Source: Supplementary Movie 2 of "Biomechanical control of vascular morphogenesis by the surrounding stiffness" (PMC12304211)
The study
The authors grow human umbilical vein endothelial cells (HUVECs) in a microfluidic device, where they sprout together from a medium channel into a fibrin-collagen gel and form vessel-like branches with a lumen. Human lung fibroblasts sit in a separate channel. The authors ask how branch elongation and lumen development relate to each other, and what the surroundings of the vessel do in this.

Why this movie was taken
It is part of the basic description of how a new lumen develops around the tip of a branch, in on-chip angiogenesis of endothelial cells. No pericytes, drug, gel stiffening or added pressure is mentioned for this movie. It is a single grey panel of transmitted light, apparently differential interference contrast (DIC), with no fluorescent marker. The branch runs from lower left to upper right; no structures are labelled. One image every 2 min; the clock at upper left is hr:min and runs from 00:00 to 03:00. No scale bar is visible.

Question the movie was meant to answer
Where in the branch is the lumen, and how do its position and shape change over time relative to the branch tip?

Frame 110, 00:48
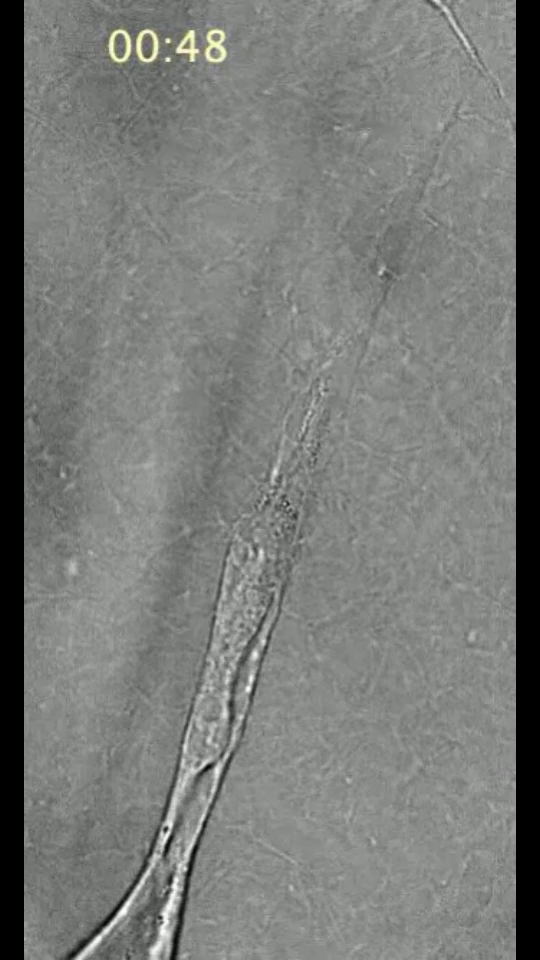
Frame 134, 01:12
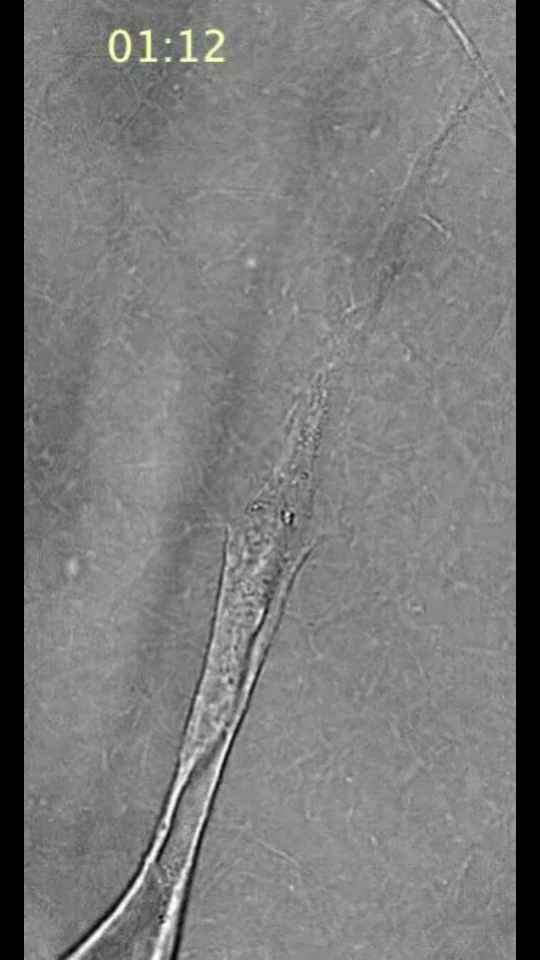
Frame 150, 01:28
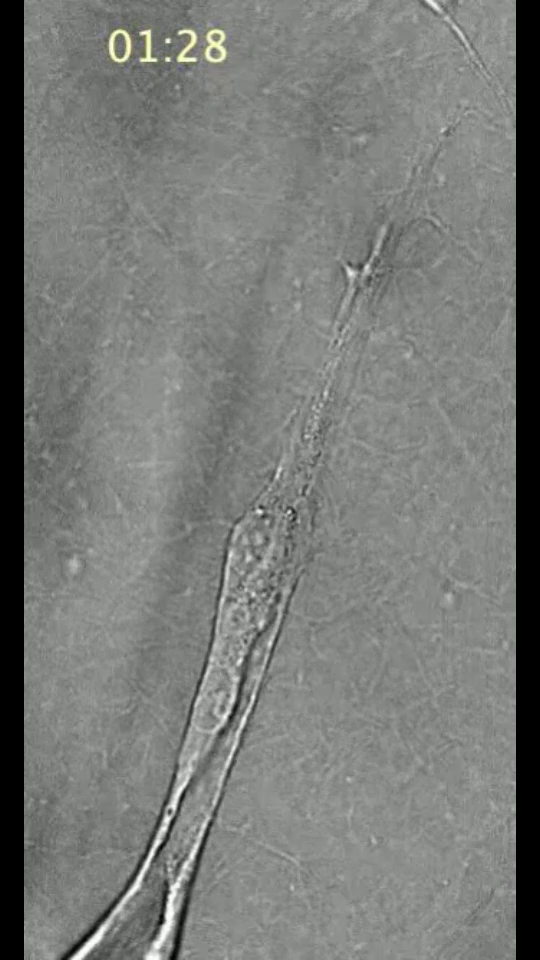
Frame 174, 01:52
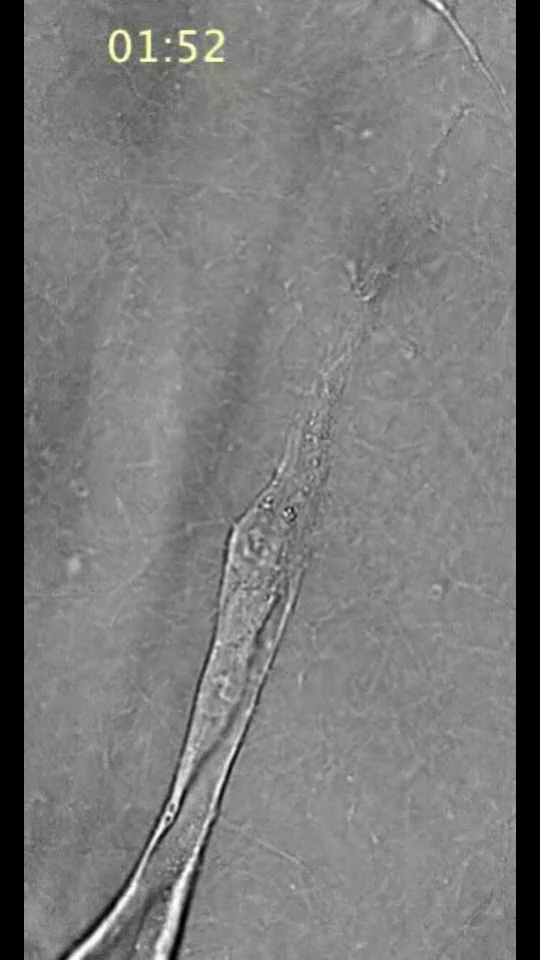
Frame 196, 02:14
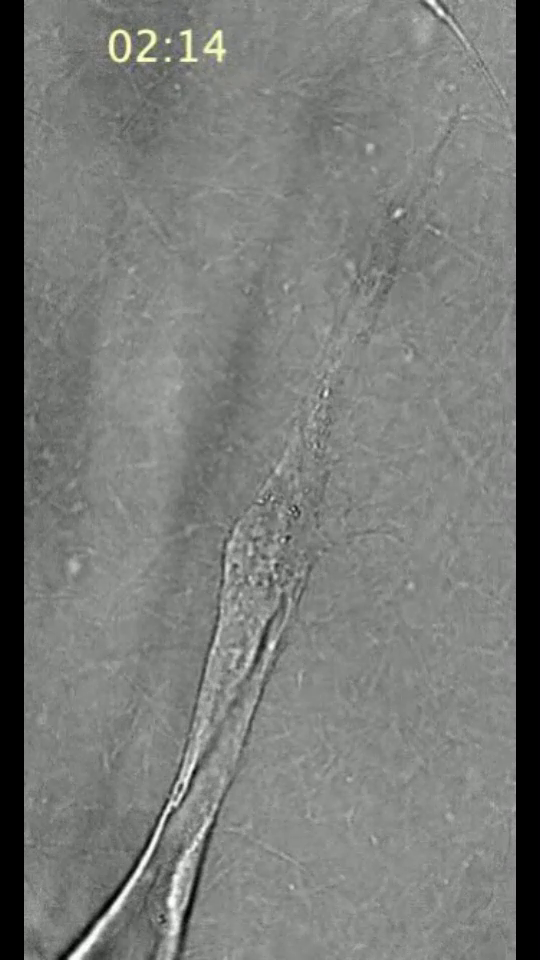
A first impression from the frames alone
Full-width lumen follows a follower cell that moves tipward toward a stationary front body. Frames: the probable nucleus of the follower shifts tipward before and during channel widening. Its oblique rear edge disappears around 02:18-02:30, and clear, nearly parallel-sided lumen then occupies that place. The full-width front stops when the nucleus stops (about 02:34-03:00). The granular front body and leading process gain no net ground. Inference: broad lumen may elongate when the cell occupying the stalk vacates it, so the lumen front would be set by cell traffic as well as by fluid pressure. This could let the lumen catch up with a paused tip. Pressure pushing the cell forward is the main alternative.

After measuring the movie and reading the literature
Wide vessel channel opens behind a moving cell
In one growing vessel branch (one moving nucleus), a nucleus slides about 28 µm toward a front cell body that advances little, and the hollow channel is wide only behind that nucleus, although a thin channel had already opened beside and ahead of it; what causes this is untested.

The tests that would settle the cause are missing: labelled membranes in 3D, a lumen dye, changed pressure, and many branches. None can be run on this unlabelled movie. The one timing test available came out weak. What follows is one nucleus in one branch.

Seen: the nucleus moves 130 px, about 28 µm by the bar of Supplementary Fig. 2a, toward the tip. Wall and gel texture end within 7 px of their start, with excursions up to 13 px, so this is not drift. The granular front body gains little: 4-18 px by one feature, 19 by another. The leading process was not tracked.

Seen: the channel is wide only behind the nucleus. The point where clear lumen exceeds half the branch width is at s=145 px at 60 min and about 200 px at the end. Its last advance, 153 to 209 px at 120-150 min, overlaps the nucleus's fastest movement and the forward shift of a vesicle near the tail, 92 to 135 px at 110-150 min. Part of this advance falls where the edge trace is unreliable.

Against tight coupling: from 60 to 120 min the nuclear rear edge advances 45 px while the front wobbles between 139 and 163 px. Front velocity correlates 0.39 with the rear edge and only 0.17-0.30 with the vesicle. A narrow channel already lies beside and ahead of the nucleus by 12-36 min, as the authors' outline at 30 min agrees. The lumen tip was not waiting for this cell to leave.

Inferred: the cell's bulk narrows the channel beside it, so its position sets where the lumen is wide. Pressure is a strong rival. The branch widens at all levels measured, and base and distal parts swell together at 60 and 100 min, when the front also peaks. Pressure expands such branches in the group's earlier work. The paper's rule that expansion slows the cell fits only in part: the distal branch had already widened while the nucleus accelerated. Nor is it proven that nucleus and front body belong to different cells.

Of four other movies, none shows the front advance. Movie 6 shows similar geometry by eye, a sliding cell with narrow lumen beside it and wide lumen behind, but that lumen was wide from the start.

The source paper outlines this lumen and tracks nuclei in other branches. Its authors call the causal order open. Tube shaping by cell rearrangement is known. What remains new is one measured example, with cause untested.

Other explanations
(1) Luminal pressure inflates the branch and moves or flattens the cell: 35% as main driver. For: width rises at every level measured; base and distal widths swell, narrow and swell together at about 60, 70-80 and 100 min, and the half-width front peaks at 100 min too; pressure expands such branches in the group's earlier work. Against: the nucleus moves steadily through the narrowing.
(2) The paper's own rule, lumen expansion slows the cell: 30% for the final slowing. For: distal width goes from 66 to 70 px during slowing. Against: the same region had already widened from 54.5 (70 min) to 66 px (140 min) while the nucleus accelerated. Crowding against the front body is equally possible.
(3) Nucleus moving within one tip cell: 25%. The nucleus and front granular body could belong to the same cell, since no boundary is labelled. Against: a possible second nucleus-like oval in the front body, unproven.
(4) Distal side pockets join the proximal lumen: 30% as part of the process. For: apparent closed stretch beside the nucleus at 12-36 min. Against: the connection may be out of focus; the authors trace one continuous lumen at 30 min.
(5) Drift or focus artefact for the nuclear motion: under 5%. Focus could affect the gap trace more; a wall jump at 108 min is unexplained.

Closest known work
Nearest: PMC12304211 (source, opened in excerpts). Same movie and lumen outlines, with nucleus-versus-lumen analysis in other branches. What is left as new is only the nuclear track in this branch and its loose timing against the wide-lumen front (n=1).
PMC9098626 (opened in excerpts): same chip; pressure expands branches, stretches cells and inhibits directed migration. Supports the pressure rival; no cell-rear versus lumen-front tracking in the passages read.
PMC8380458 (opened in excerpts): zebrafish; cell rearrangement by junction remodelling makes multicellular tubes, and rasip1 mutants show luminal pockets. Same general idea; no vacating follower in the passages read.
PMC6594931 (abstract only): cells overtake and U-turn in sprouts.
PMC11841990 (abstract only): water inflow and pressure drive tip-cell migration.
PMC6863396 (abstract only): rear retraction in 3D matrix migration, not vessels.

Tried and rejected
Tight coupling of wide front to nucleus: rejected, because the front wobbles between 139 and 163 at 60-120 min without following a 45 px rear-edge advance. Tail vesicle as predictor of the front: weak, 0.17-0.30. First inner-edge tracer: at s=260-290 after 110 min it took the inner edge for the wall; walls were re-traced with a hand-set prior, which may bias absolute widths. Channel closing at s=200 at 75-85 min as nuclear passage: confounded by whole-branch narrowing. Scripts that failed and were redone: a check (missing module), a check (border patch).

